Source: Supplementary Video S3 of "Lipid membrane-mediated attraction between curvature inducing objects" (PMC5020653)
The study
The authors attach micrometre-sized polystyrene particles to giant unilamellar lipid vesicles, a cell-free model of membrane proteins on a membrane, and use confocal microscopy and particle tracking to test whether and how the membrane affects how particles move relative to each other. Particles carry avidin, which binds biotin on the lipids; the amount of avidin sets the adhesion strength.

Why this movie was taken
It shows the non-wrapped condition, in which particles are attached to the outside of the vesicle but not enclosed by membrane; another movie shows wrapped particles. Magenta is the vesicle membrane (DOPC with rhodamine-labelled lipid); green is the particles (BODIPY dye, about 1 µm across). Single panel: a confocal slice sequence of the top part of one spherical vesicle, so particles out of the focal plane look dim. It plays in real time; interaction movies were recorded at 29–57 frames per second, the exact rate here is not stated, and there is no clock. Many frames in the file are repeats. Scale bar 5 µm. The vesicle's membrane tension is not stated.

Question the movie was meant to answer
How do non-wrapped particles on the same vesicle move relative to one another over time?

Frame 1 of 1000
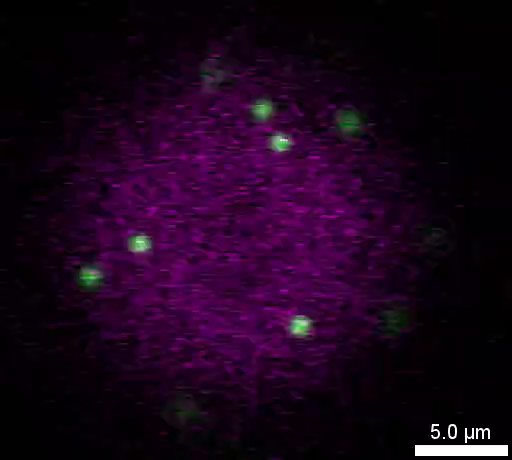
This is a stripped-down model of a cell surface: a closed fluid DOPC bilayer with no cytoskeleton, carrying micrometre-sized particles that stand in for membrane proteins. Avidin on each particle grips biotinylated lipids, and because those lipids can flow within the bilayer, an attached particle should be able to diffuse over the vesicle while staying bound. How far the membrane bends around a particle depends on adhesion strength set against bending rigidity and tension. Here the particles are stuck to the outside without being enclosed, so the membrane beneath them is probably little deformed. In other work, particles that strongly bend a membrane can influence each other through the curvature they share; the test is whether these non-wrapped ones move independently or show attraction or repulsion.

At the start, the particles are dispersed over the vesicle's cap, where rhodamine-lipid fills a broad disc because the slice grazes the membrane. About six particles are clearly visible and roughly four are fainter, most of them near the rim, where the vesicle curves away from focus. None touch: the closest pair sits about 2 µm apart centre to centre in projection, another about 3 µm. One frame cannot distinguish a chance encounter from an attraction, so these pairs are the ones to follow.

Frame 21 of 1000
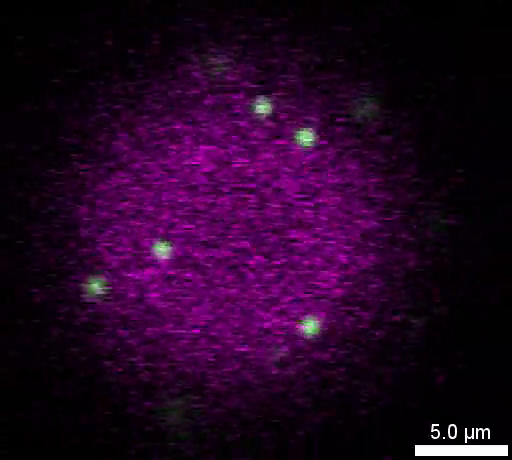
The attached particles are diffusing over the fluid bilayer, and a close encounter ends without capture. The closest pair first came together, from about 2 to about 1.5 µm centre to centre, leaving a gap of roughly half a particle diameter in projection. They then separated to about 2.8 µm and stayed near that distance. The other pair fluctuated around 3 µm before opening to about 4 µm, mainly because its inner partner wandered toward the middle of the cap. Because separations cancel any drift of the whole vesicle, these changes are true relative motion.

This is what independent Brownian motion would produce, with thermal kicks balanced by drag from membrane and water. A strong, lasting attraction at this range is unlikely, but one excursion cannot exclude a weak attraction or show repulsion. The particle near the upper rim moved outward and dimmed, probably following the curved membrane out of focus rather than detaching.

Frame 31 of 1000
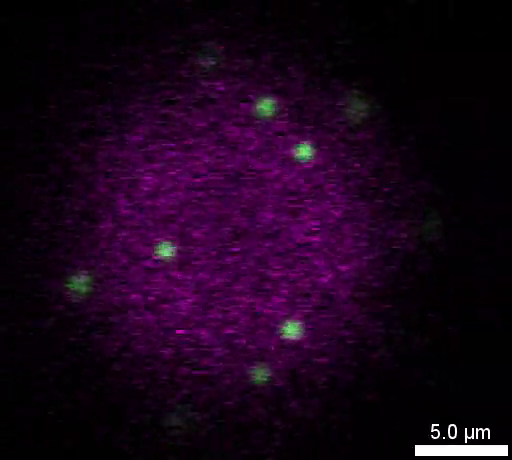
The attached particles keep wandering over the bilayer, and no neighbours are captured. The upper pair dips to about 2.6 µm, then opens to about 3.2 µm. The pair toward the left edge holds near 4 µm before widening to about 5 µm, mostly because its outer partner moves rimward. A third pair, near the lower edge, fluctuates around 2.3–2.5 µm and then opens to about 3 µm.

Three widening pairs do not establish repulsion. Neighbours chosen because they start close tend to diffuse apart, and other distances shrink: the bright lower particle comes about 1 µm nearer the left pair's inner member, so the array is not simply expanding. The lower pair also shares a sideways shift of about 1 µm, which could be chance or drag coupled through lipid and water flow.

The lower pair's dim member brightens, probably by entering focus. Its faint signal was already present, so this is not evidence of new binding.

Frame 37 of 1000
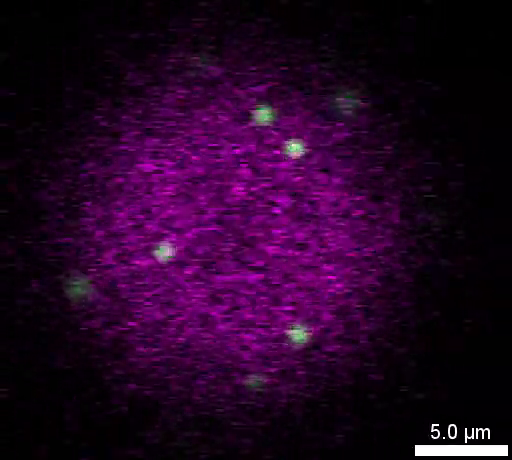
The attached particles keep changing partners' distances in both directions, as expected if thermal motion dominates. The upper pair, which had been widening, now approaches from about 3.2 to 2.4 µm, with both particles moving into the gap. The lower pair opens further, from about 3 to 3.5 µm, while the left pair stays near 5 µm. The upper pair's return weakens any case for strong repulsion over a few micrometres, but one approach is not attraction either.

The outer members of the lower and left pairs dim near the rim, probably because they slide down the curved membrane out of focus. Rhodamine-lipid looks brighter at the end only because its signal flickers from frame to frame over cap and rim together; a focus shift or lipid rearrangement would redistribute it instead. The membrane signal overlapping the particles forms no clear ring, so it gives no evidence of wrapping.

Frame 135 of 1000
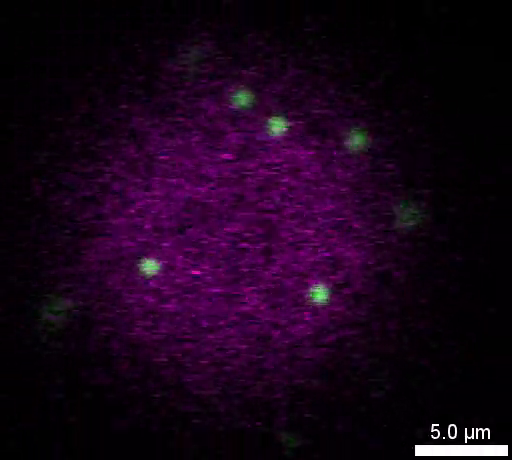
The particles attached to the bilayer still move like thermally driven, unbound neighbours, although one pair now stays close for longer. The upper pair closes from about 2.4 µm and wanders between about 1.5 and 2.7 µm without touching, ending near 2.4 µm. Both members shift about 1.5 µm toward the rim while their axis swings back and forth, so they are not rigidly linked. Particles elsewhere move in different directions, so a simple drift of the vesicle cannot explain this. A lingering chance encounter, or drag coupled through lipid and water, is probably enough; weak attraction cannot be ruled out. Near the sloping rim, projected gaps also underestimate true distances.

The lower pair keeps separating, to nearly 7 µm, before its outer member fades too far to follow confidently. The left pair fluctuates between about 4.3 and 5.9 µm. Two particles on the opposite flank brighten as they come into focus, and both were faintly detectable before. Rhodamine-lipid flickers over the whole cap without a lasting change and shows no ring around particles.

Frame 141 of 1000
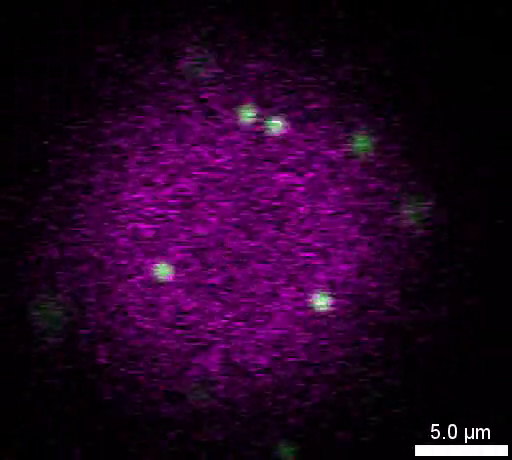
The upper pair approaches again because one particle wanders toward its neighbour. The separation falls from about 2.4 to 1.6 µm, most of it early, then stays near 1.6–1.7 µm. The outer member moves about 0.9 µm inward while the inner one barely shifts, so this looks more like one particle's random excursion than mutual pulling, although a single approach cannot settle it. The particles still do not touch: roughly half a particle diameter or more separates their surfaces. They have recently parted from similar distances, so whether they stay now is the useful test of weak attraction.

Elsewhere the left pair opens from about 5.4 to 6.3 µm as its inner particle moves toward the cap's middle, so approach is not general.

Rhodamine-lipid looks brighter over the cap and over the particles, but this is within its frame-to-frame flicker and says nothing about the membrane's shape. No persistent closed ring indicates wrapping.

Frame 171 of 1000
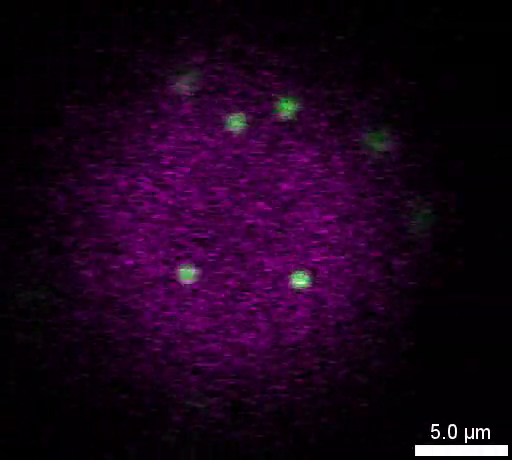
The upper pair's particles part again, so the test set by their last close approach comes out against lasting capture. From about 1.6 µm they open to about 2.4 µm, drift back to about 2 µm, then separate to about 2.9 µm as their axis swings. This back-and-forth fits thermal diffusion over the fluid bilayer; a steady escape would have suggested strong repulsion. A shallow attraction could still make such visits more frequent, which only statistics over many encounters would show.

Meanwhile, the two bright particles on the lower half of the cap approach unevenly from about 8.7 to 6.1 µm, both moving inward. At this distance, independent wandering probably suffices, and one approach does not reveal a pull.

The left pair opens to about 8 µm before its outer member becomes too faint to follow. It lies at the edge of the visible cap, where the membrane curves away from focus, so defocus is likelier than detachment. The particles still show no persistent membrane ring.

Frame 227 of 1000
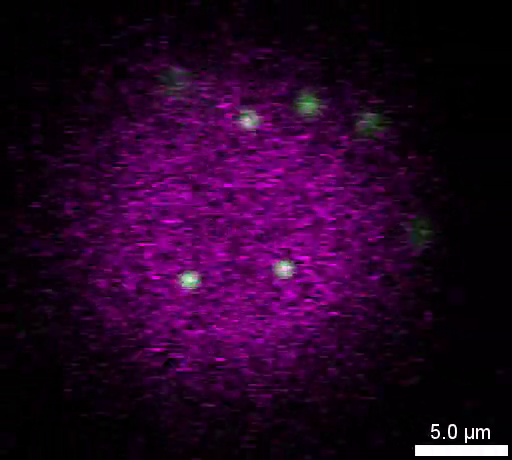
The attached particles keep changing neighbours without settling beside any of them, as expected if thermal diffusion dominates. The upper pair opens from about 2.9 to 5.3 µm, because its members move apart, then closes to about 3.3 µm. Near the widest point, the inner member has wandered to within about 2.5 µm of the faint rim particle, yet it turns back rather than being captured.

Its partner meanwhile gains a closer neighbour on the other side: their separation shrinks from about 5.2 to 3.3 µm, rises to about 4 µm, dips to 3 µm and ends near 3.4 µm. The two particles lower on the cap widen from about 6.1 to 7.2 µm, then close to about 5 µm and hover there. That reversal weakens the idea that their earlier approach was a steady pull.

Rhodamine over the particles rises and falls with the flicker of the whole cap and forms no persistent ring, so it does not indicate wrapping.

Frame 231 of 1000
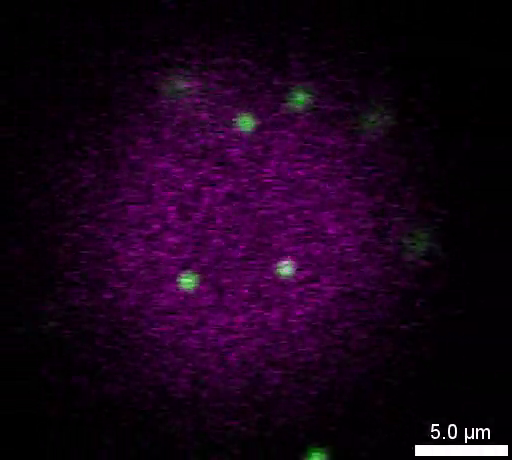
Thermal motion still sets the spacing of the attached particles, and this brief interval adds one separation but no capture. The upper pair stays at about 3.1–3.5 µm and the two lower particles at about 5–5.3 µm, with changes no larger than the usual random step. The upper pair's outer member moves away from its rimward neighbour, from about 3.4 to 4.1 µm, as that neighbour fades, probably further down the curved membrane and out of focus. Their closeness was therefore also temporary.

A bright particle enters from the lower edge of the field, well beyond the visible cap. The attached rim particles are dim even closer in, where the membrane slopes out of focus, so this sharper one is probably unbound and drifting in the surrounding water. It could be on other membrane, but none is visible around it.

The drop in rhodamine over the cap is flicker of the whole channel and does not bear on wrapping.

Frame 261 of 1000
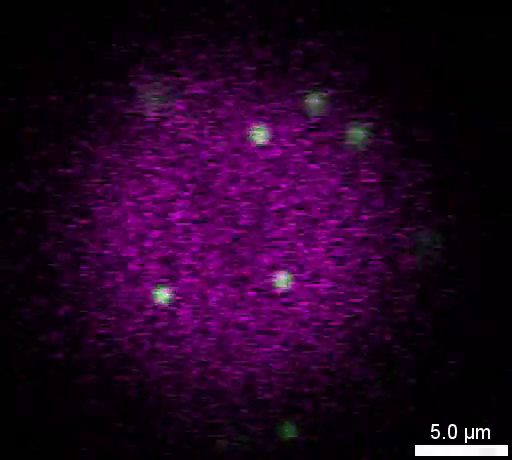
The attached particles keep exchanging neighbours through thermal motion, now with one approach and two separations. The upper pair only jitters, between about 3.1 and 3.9 µm, while its outer member and the rimward particle beyond it close from about 4.1 to 2.6 µm, ending near 2.9 µm. The rim particle moves inward first, then the outer member moves toward it, with no contact or capture. The rim particle brightens on the way in, supporting focus on the sloping membrane as the reason it looked dim.

The two lower particles stay near 5.3 µm, then open to about 6.5 µm, mostly because one moves outward. The upper pair's inner member and the faint particle on its other side part from about 4.1 to 6 µm. Approach is therefore not general.

The off-cap particle drifts about 2 µm, then dims, with no visible binding to the vesicle. It has no membrane around it, yet its rhodamine-channel signal is about 0.3 of its own dye signal, much as for cap particles above their surroundings. That excess is therefore probably particle dye leaking between channels, added to overlapping membrane, and shows no extra membrane coat.

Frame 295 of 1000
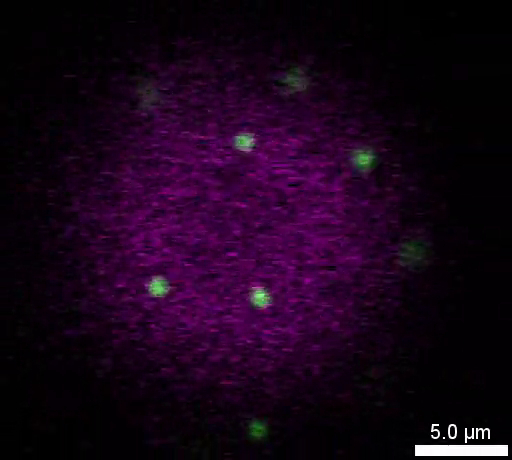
The attached particles separate again after a close approach, so the rimward neighbours did not capture each other either. The upper pair's outer member and that neighbour part rapidly from about 2.9 to 4.5 µm, reach about 5.6 µm as both move apart, then hover there. A short burst of separation followed by a pause resembles a Brownian excursion more than a sustained push, although a short-range repulsion cannot be excluded from one event.

The upper pair remains near 3.7–4 µm before ending at about 4.3 µm. The two lower particles fluctuate between about 5.9 and 6.5 µm, then close to about 5.5 µm, partly reversing their last separation. Opposite changes on one vesicle again argue against a common pull or push.

The off-cap particle brightens again and drifts about 1.5 µm toward the side without reaching the visible cap. It is probably still free in the water, but its long stay nearby leaves attachment to unseen membrane possible.

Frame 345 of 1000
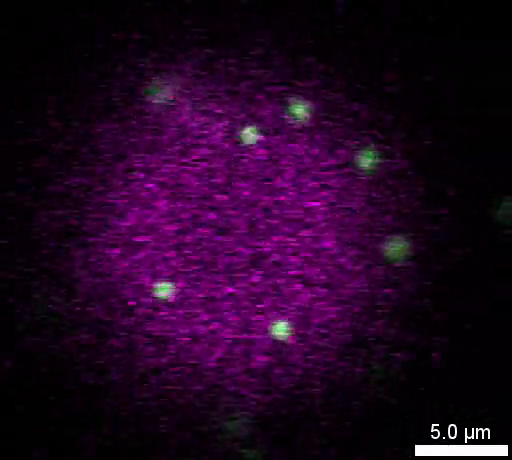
The attached particles make several close approaches at once, but none becomes a capture, so thermal diffusion remains the simplest account. Early on, three pairs shrink together: the upper pair from about 4.3 to 3 µm, the two lower particles from about 5.5 to 4.4 µm, and the two on the flank from about 5.6 to 3.6 µm. This is not a general contraction, because the upper pair's outer member and its rimward neighbour part to about 6.4 µm.

The directions then reverse. The lower two separate to about 7.1 µm, mostly as one moves outward, before easing to 6.6 µm, and the flank two reopen to about 5 µm. The pair that had parted closes from about 6.4 to 4 µm as both members move. The upper pair rebounds and returns near 3 µm, and its outer member brightens as it moves inward, into focus.

The off-cap particle drifts to the edge of the field and fades, making unseen membrane a less likely anchor. Rhodamine over the attached particles flickers without a persistent ring, so there is no sign of wrapping.

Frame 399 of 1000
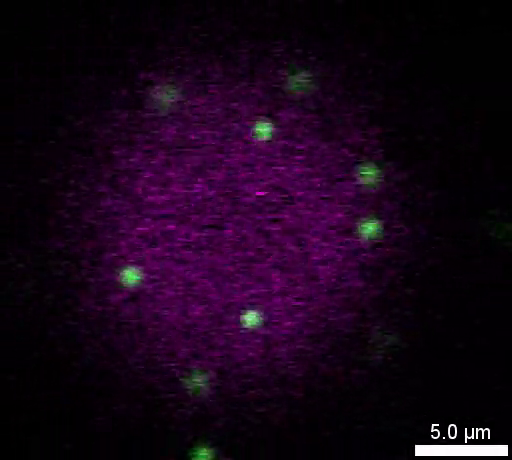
The attached particles go on diffusing independently over the fluid bilayer, and the flank two now make the closest approach. They close from about 5 to 4 µm, waver between about 3.3 and 4 µm, then reach about 2.9 µm at the end as both move toward each other. Step, pause and step suits Brownian motion, but only what follows can show whether the encounter lasts.

The upper pair stays at about 3–3.8 µm while its axis swings, and its rimward member fades toward the sloping membrane: a fairly stable spacing without a rigid link. The two lower particles dip from about 6.6 to 5.6 µm, then reopen to about 7 µm, so nothing draws all neighbours together.

A rim particle below them moves inward by about 3 µm and brightens into focus. Another, sharp well beyond the cap at the lower edge, is probably unbound. The attached particles' rhodamine-channel excess over the surrounding cap stays near 0.3 of their own dye signal, as for unbound particles, so it shows no added membrane coat.

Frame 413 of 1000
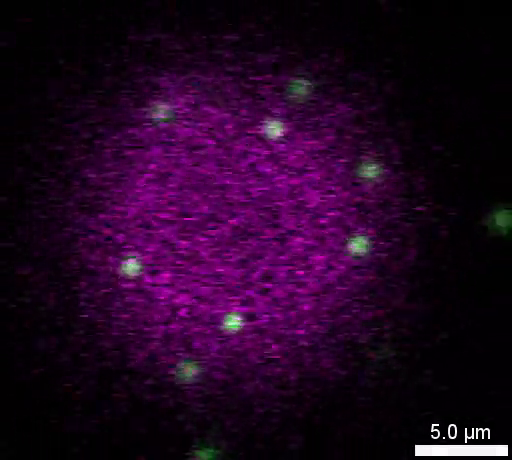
The flank two settle the question left by their last approach: they escape by diffusion. They first edge closer, from about 2.9 to 2.6 µm centre to centre, pause near 2.8 µm, then open quickly to about 3.8 µm as both move apart, and drift to about 4 µm. Such a visit shows no binding; the fast separation alone is not evidence of repulsion, since thermal steps vary.

Meanwhile other neighbours converge. The upper pair rises to about 3.4 µm, then closes to 2.6 µm, with both members contributing. The central lower particle and the rim particle below it close from about 4.4 to 3.5 µm, and the two lower particles from about 6.8 to 6.2 µm. Simultaneous opposite changes on one vesicle again favour independent Brownian motion.

Rhodamine shows no ring around the particles; its rise over cap and particles together is flicker of the whole channel. A particle brightening well beyond the flank is probably unbound.

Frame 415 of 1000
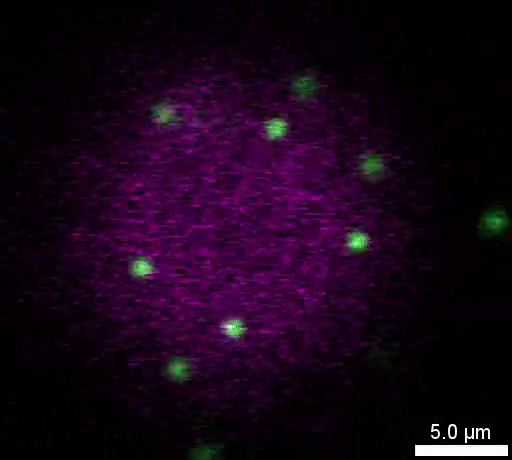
The attached particles take only small thermal steps here, and no pair is captured or expelled. The largest step belongs to the outer of the two lower particles, which moves about 0.6 µm inward while its partner shifts only about 0.3 µm, bringing them from about 6.2 to 5.9 µm. The rim particle below moves about 0.5 µm the other way, so its distance from the central lower particle widens slightly, to about 3.7 µm. The upper pair stays near 2.6–2.8 µm and the flank two near 4.1 µm, within the usual random step. Such uncoordinated steps fit independent diffusion, but the interval is too short to test a weak interaction.

Rhodamine is briefly dim over the whole vesicle at once, which is flicker rather than a change in the membrane. A streak on one side of the central lower particle is not a closed ring, so it does not show wrapping. The off-cap particle beyond the flank drifts about 0.4 µm closer without binding; its faint halo is in the particle dye, so it is probably defocus.

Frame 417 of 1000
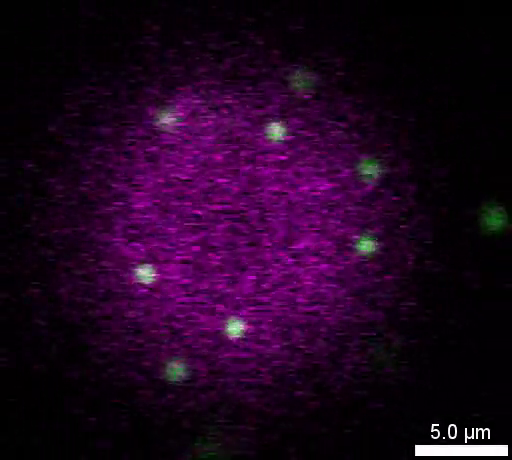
The attached particles take another set of small, uncoordinated thermal steps, with no capture or expulsion. The upper pair opens from about 2.8 to 2.9 µm, its outer member edging rimward and dimming, so its latest approach has not led to contact. The two lower particles close slightly, from about 5.9 to 5.6 µm, mainly through the outer one's movement while its partner stays put. The central lower particle and the rim particle below it edge apart to about 3.9 µm, and the flank two remain near 4.1 µm. These changes barely exceed a single random step and differ in sign, so they fit independent diffusion but do not test a weak interaction.

Rhodamine recovers at once from its brief dip, confirming flicker rather than a lasting change in the membrane. The attached particles' rhodamine-channel excess remains about 0.3 of their own dye signal, and it forms no distinct closed ring, so it does not indicate wrapping.

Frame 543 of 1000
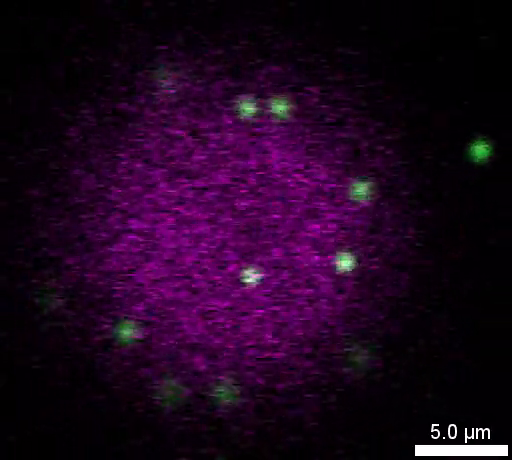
The upper pair makes the movie's closest encounter yet, and its particles still do not stick permanently. They close in uneven steps from about 2.9 to 1.6 µm, mainly as the outer one moves inward and brightens into focus, then linger between about 1.2 and 2.1 µm. Late on they come within about one particle diameter, their images merging briefly. Their axis swings through roughly a right angle, and they reopen to about 1.8 µm. Strong short-range repulsion is therefore unlikely, and so is a rigid bond, provided they truly nearly touched on the sloping membrane. Slower separation when close, because drag couples neighbours, could explain the lingering; weak attraction remains possible.

Elsewhere the two lower particles close to about 4.4 µm, then open to 7.7 µm. The flank two widen to about 6.5 µm and return to 4 µm, and the central lower particle and the lower flank one come about 3 µm nearer each other: no common pull. The off-cap particle beyond the flank drifts past without binding. Rhodamine-lipid forms no persistent ring, even around the close pair.

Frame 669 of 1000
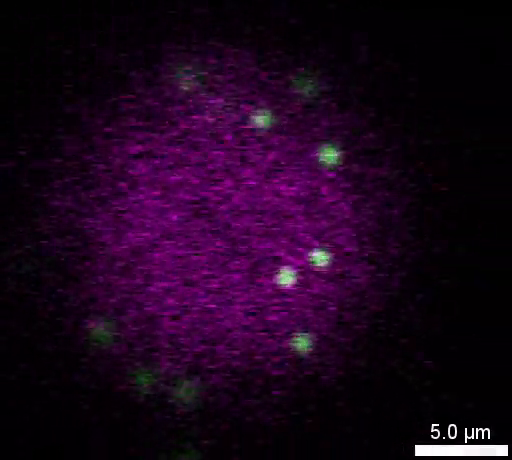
The attached particles make and break several close contacts here, still as diffusing neighbours rather than bound ones. Two faint particles at the lower rim close from about 3 µm until their images merge, stay overlapped or nearly so for a while, then reappear as two and end about 2.3 µm apart. Even this encounter is not irreversible. On the steep membrane they may have lain at different heights, so true contact is unproven; the lingering fits coupled drag or a weak attraction.

The upper pair's encounter also ends: it lingers near 1.5–1.9 µm a little longer, then opens to 4.6 µm and returns to 3 µm. The flank two close from about 4 to 2.4 µm early on and then part to 5.5 µm, another visit without capture. Meanwhile the central lower particle and the lower flank one close unevenly from about 5 to 2.1 µm, a fresh test of capture.

The off-cap particle vanishes without binding, supporting a free one. Particles still carry no persistent rhodamine-lipid ring.

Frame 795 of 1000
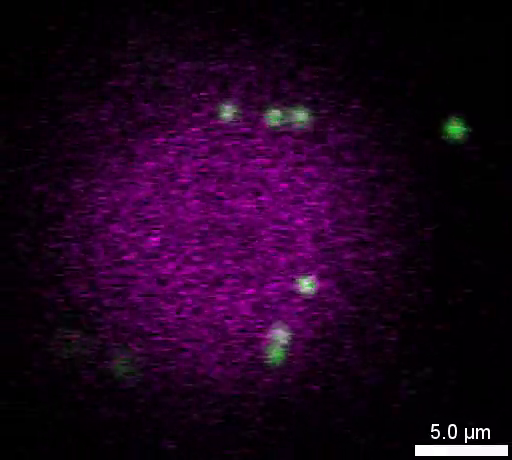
The attached particles gather into a loose group of three and then disperse, so even a shared neighbourhood does not bind them. The central lower particle, the lower flank one and the rim particle below briefly form a triangle with all gaps within about 2.5 µm, then string out into a bent row. In other work, three spheres that strongly deform a membrane pull into a compact triangle that stays stable (PMC11363220).

The lower pair set up last time as a test of capture fails to bind: it closes from about 2.1 to 1.2 µm, lingers while its axis swings, then parts to about 3 µm. The central particle meanwhile closes on the rim particle from about 3.6 to 1.5 µm, reopens to about 2 µm, then ends about 1 µm away, touching in projection.

Near the upper rim, the upper pair's outer member and the upper flank particle close from about 4 to 1.4 µm, reopen to 2.1 µm and return to 1.4 µm, their axis turning until it runs along the rim. That is not a rigid link; both new encounters need watching. The flank two part to about 9–10 µm, so there is no common pull.

Another off-cap particle appears, with no membrane around it, probably free. No attached particle shows a membrane ring.

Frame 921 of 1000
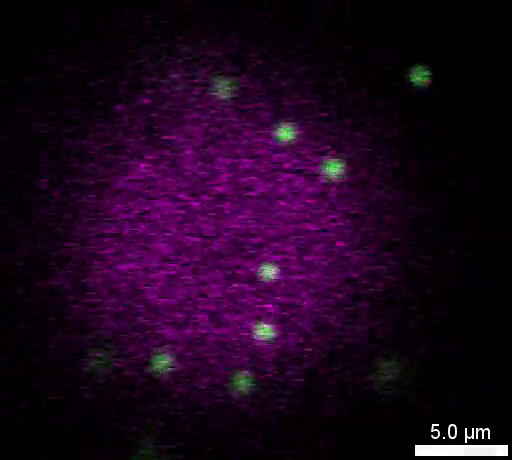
Both encounters left open last time end in escape, so even near-contact does not lock these non-wrapped particles together. The central lower particle and the rim particle below it part from about 1 to 3 µm, then wander between about 2.2 and 4.5 µm and end near 3 µm. The particles near the upper rim first open from about 1.4 to 2.3 µm and return to about 1.1 µm. They linger there almost touching, with their axis now oblique to the rim, then separate to 3.2 µm. Part, return and part again suits diffusion, with drag slowing close neighbours. A shallow attraction could also prolong such visits, but an irreversible bond would not release them.

The central lower particle and the lower flank one fluctuate around 3–4 µm, open to about 5.4 µm as the flank one moves inward, then return to 3.2 µm. A left rim particle moves about 2 µm inward and brightens into focus.

The off-cap particle drifts about 3.5 µm without binding, and attached particles still show no persistent rhodamine-lipid ring.

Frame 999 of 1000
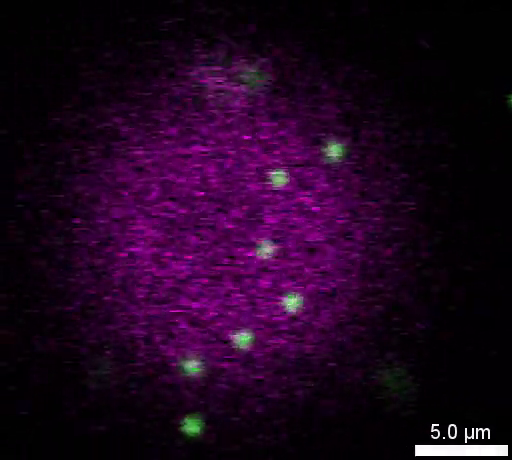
The attached particles end the movie still exchanging neighbours by diffusion, with no pair bound. The central lower particle and the rim particle below it close from about 3 to 1.8 µm, part to 3 µm, dip again to 2 µm, and finish near 3.5 µm. The upper-rim pair rises to 3.7 µm, dips to 1.9 µm and returns to 3.3 µm as its axis swings. The pair's inner member wanders inward, halving its distance to the lower flank particle, to about 3.9 µm.

By the end, six particles on the cap form a loose arc, with neighbours about 3–4 µm apart. Membrane-bending particles are predicted elsewhere to form chains, but these gaps are two or more particle diameters and were uneven moments earlier, so chance is likelier. One off-cap particle fades without binding. Another sharpens below the rim, where attached particles look dim and no membrane surrounds it, so it is probably unbound.

Across the movie, ringless, non-wrapped particles met repeatedly and always escaped when followed. That argues against strong, lasting attraction, but only separation statistics could exclude a weak interaction.

